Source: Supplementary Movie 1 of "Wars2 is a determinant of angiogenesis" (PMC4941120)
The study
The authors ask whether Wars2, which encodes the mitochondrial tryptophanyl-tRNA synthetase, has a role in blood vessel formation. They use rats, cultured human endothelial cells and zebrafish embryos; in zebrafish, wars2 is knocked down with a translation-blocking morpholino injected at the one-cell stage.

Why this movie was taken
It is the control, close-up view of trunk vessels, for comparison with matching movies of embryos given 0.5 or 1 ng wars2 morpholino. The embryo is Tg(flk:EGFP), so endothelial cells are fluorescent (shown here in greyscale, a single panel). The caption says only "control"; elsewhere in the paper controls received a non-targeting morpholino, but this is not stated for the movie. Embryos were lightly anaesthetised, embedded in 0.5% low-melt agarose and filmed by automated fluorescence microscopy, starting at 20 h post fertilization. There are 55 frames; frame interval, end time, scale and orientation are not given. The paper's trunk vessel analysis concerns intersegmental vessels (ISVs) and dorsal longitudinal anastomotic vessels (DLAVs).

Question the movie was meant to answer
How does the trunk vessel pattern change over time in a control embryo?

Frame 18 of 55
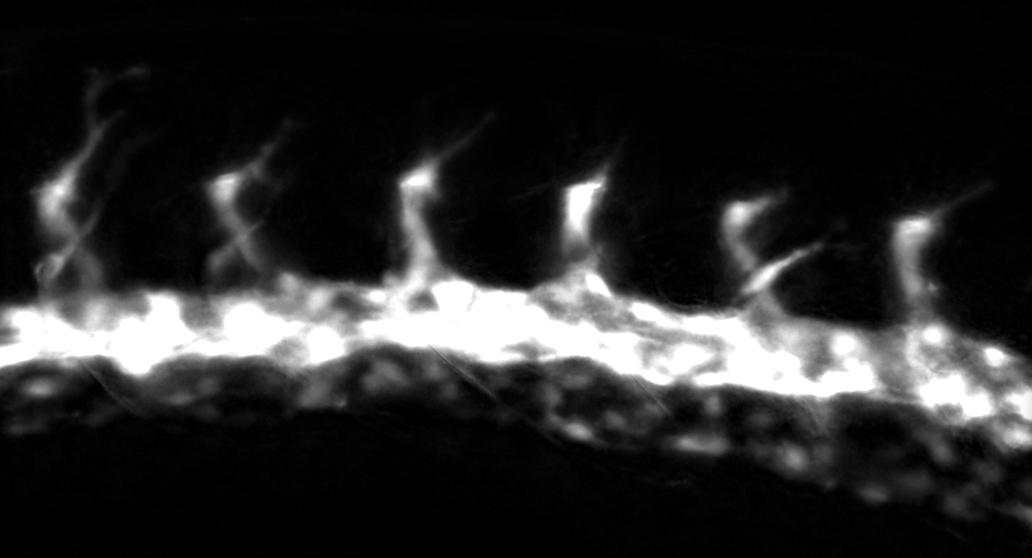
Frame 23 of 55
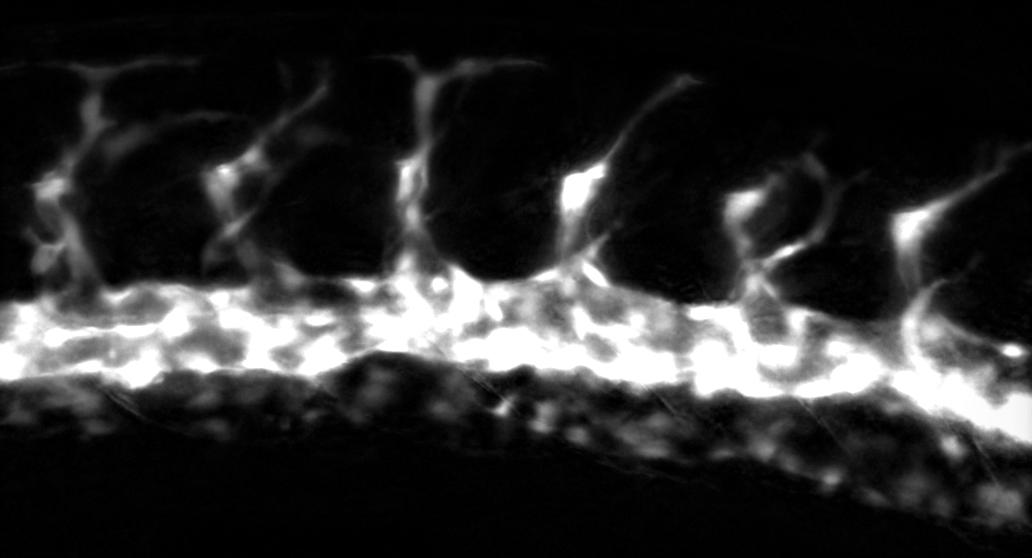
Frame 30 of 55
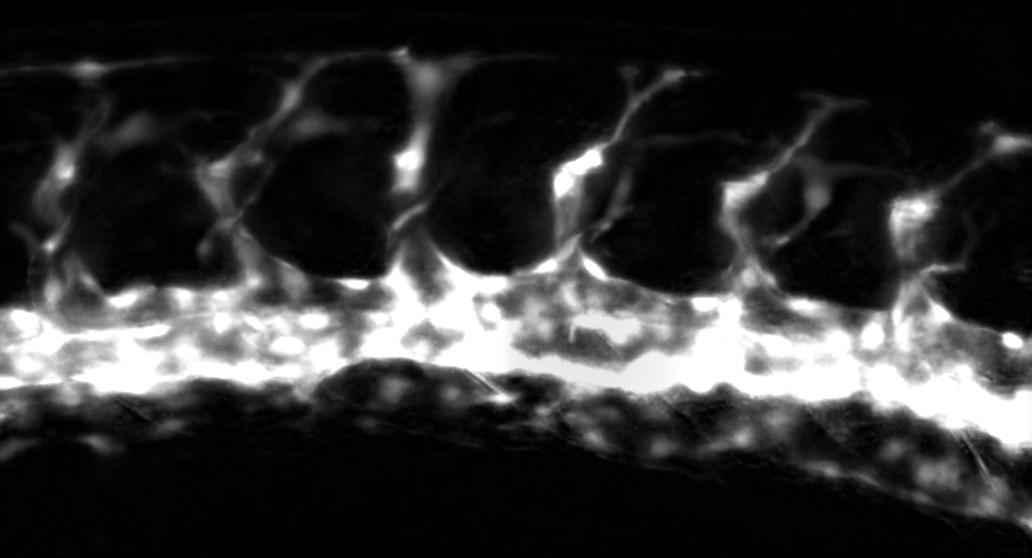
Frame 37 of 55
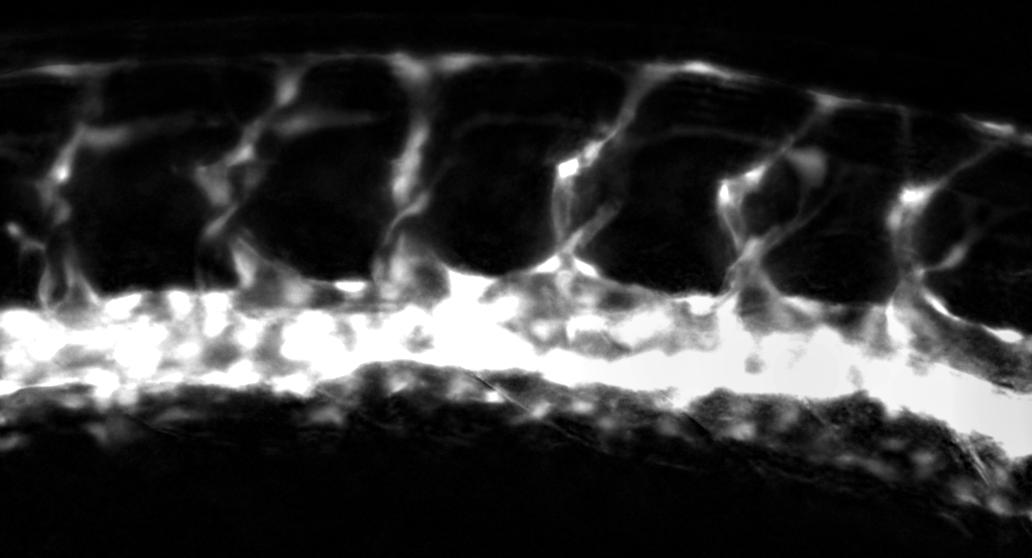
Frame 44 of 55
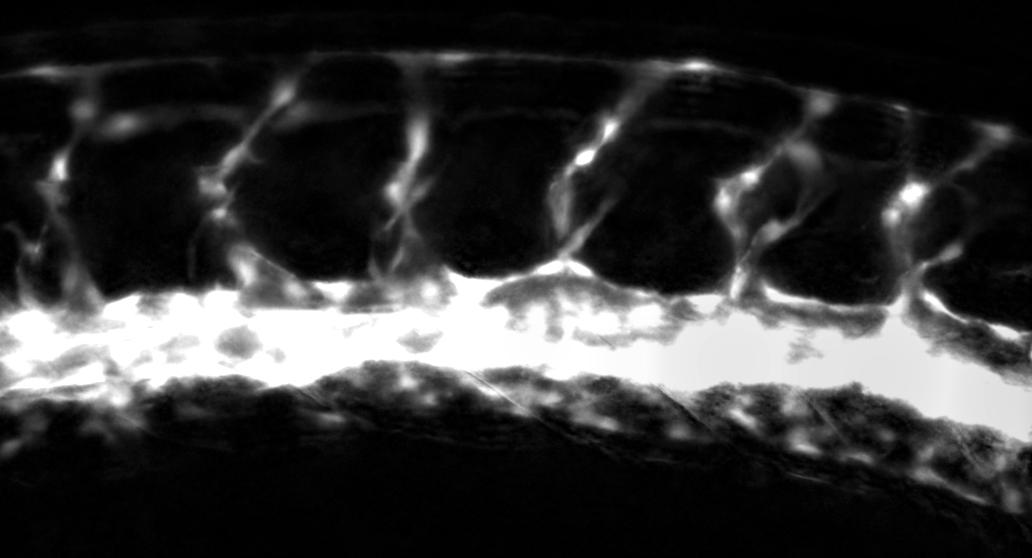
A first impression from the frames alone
Lead cells of two neighbouring second strands nearly lose their trailing link, which is then rebuilt from the base. Seen: in both strands the upper body moves on while the link below thins into a faint, beaded or apparently broken thread around frames 30-31, with a small fragment in the gap. By frames 33-37 a broader tapered strand occupies the gap from the base. The notes describe climbing bodies and a later follower but not this near-break and repair, nor its similar timing in adjacent segments. Known: tip and follower cells stay joined by junctions that rearrange during ISV growth. Inference: the leader may outrun its follower, with the follower using the remaining thread as a track. It would show how a control sprout tolerates a gap, which matters when judging broken vessels in wars2 morphants.

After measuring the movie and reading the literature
A sprouting vessel's tail thins, then thickens again
In one control zebrafish embryo, the tail linking a growing trunk vessel to its base fades for about three frames as its cell body moves up and then brightens again, and a neighbour also thins, but no break is proven and a focus change cannot be ruled out.

The decisive tests come first: the original z-stacks and cell or junction labels are not available, so neither a break nor a follower cell can be shown. The one focus test I could run came out partly against a real gap.

Trunk intersegmental vessels grow from the aorta behind a tip cell, with stalk cells budding later and keeping the link. The first reader saw two neighbouring second strands nearly lose that link and have it rebuilt. These strands are dim and join a second, lower rail parallel to the DLAV. They are probably vessels of the other body side, hence deeper and more exposed to focus and glare. That is inference.

Thinning is real in the pixels in 2 of 2 strands measured, in 1 embryo. In strand 5, contrast 8 px above the base falls from 47-50 (frames 28-29) to 16-25 (frames 30-32) and returns to 67 by frame 34, while a fragment above stays bright. Only 1 point in 1 frame comes near background; elsewhere the link stays at 12 or more, against a dark-area sd of 2.8. The bright body rises about 39 px between frames 30 and 33, then stops. In strand 4 the link's lowest point is 17-31 at frames 29-35, so it does not break. A basal rod appears at frames 36-37 but is weak again by frame 45. Strand 5 is also low again at frames 44-45 (28 and 22), so durable repair is shown in 0 of 2. The two strands differ in degree, and "broken" is too strong for both.

Focus remains a live rival. The near sprout beside strand 5 sharpens from 1.71 to 2.17 at frames 29-32, the frames of the gap, although the strand's own base and body do not change in step. Drift, bleaching and repeated frames are not supported. Movie 2 shows the same structures but is the same embryo, so it is no repeat.

My best account is ordinary stretching of a tail, then refilling by a follower or the same cell. Movement and thinning coincide in strand 5; cause is untested.

The passages and figures read (Fig. 3, Supplementary Fig. 12) do not report it. The nearest opened paper describes basal detachment in rasip1 mutants, with wild-type sprouts keeping contact. What is left as new is a brief, recovering dimming in 1 of 2 control strands. In one morphant close-up, 1 of 2 sprouts followed lost its visible base and did not regain it by frame 55; this is too few to compare.

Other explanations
1. Focus or projection effect on a dim strand (about 30%). For: fine-to-coarse sharpness of the near sprout 5 body went from 1.71 (frame 29) to 1.83, 2.15, 2.17 (frames 30-32); it then fell to 1.90 at frame 33 and stayed about 1.9-2.25; streaks like seams are visible, and threads seen at frame 29 reappear at 33. Against: strand 5 base (1.94-2.35 over frames 24-36), strand 5 body (1.62-1.86) and near sprout 4 did not change in step, and the fragment and body stayed bright. 
2. Real severance and reconnection (about 8%). For: one base point at 6 in frame 32. Against: elsewhere the link's minimum is 12 or more; 1 of 2 strands only. 
3. Same cell re-thickening, or a protrusion, without a follower: cannot be separated from the main account. 
4. Drift, bleaching, repeated frames: not supported. Drift is small, saturated area grows overall, and all frame differences are at least 4.25.

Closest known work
Nearest opened paper: PMC8380458 (passages). Wild-type sprouts keep junctional contact with the aorta; in rasip1 mutants a stalk cell detaches at the base and retracts dorsally. Same: loss at the base of a sprout as a cell moves dorsally. Left as new: only a brief intensity loss with recovery in a control embryo, seen clearly in 1 of 2 strands and without proof of detachment. 
PMC4720519 (passages): stalk cells bud from the aorta after the tip cell and keep the connection. Differs: no near-break. 
PMC6119192 (passages): tip/stalk dissociation in VE-cadherin mutants; junctional gaps measured in controls too. Differs: junctional, not cytoplasmic, gaps. 
PMC3471071 (one passage): stalk cells maintain connectivity with parent vessels. 
Nine searches gave no title or opening reporting a recovering near-break in normal embryos; this is a limited search.

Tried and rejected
Automatic ridge routing jumped to the aorta and near sprout and was replaced by a fixed path. The body-4 tracker locked on the near sprout at the window edge in several frames and was not used. Movie 2 is not a repeat: matching (best score 0.77, frame 40 to 40) and identical structures show the same embryo. Its best-matching frame was not always the same number (frame 30 matched 35 best), as the template search is weakly sensitive to time, but structures agree frame for frame in the crops. Strands 1, 2, 3 and 6 were viewed at sampled frames only and not measured; strand 2 has a club-like lower end, with no clear gap-and-return. File s8, listed as 1 ng vessel detail, opened as a whole-embryo view with the same bright clusters as s6 and was not counted separately.

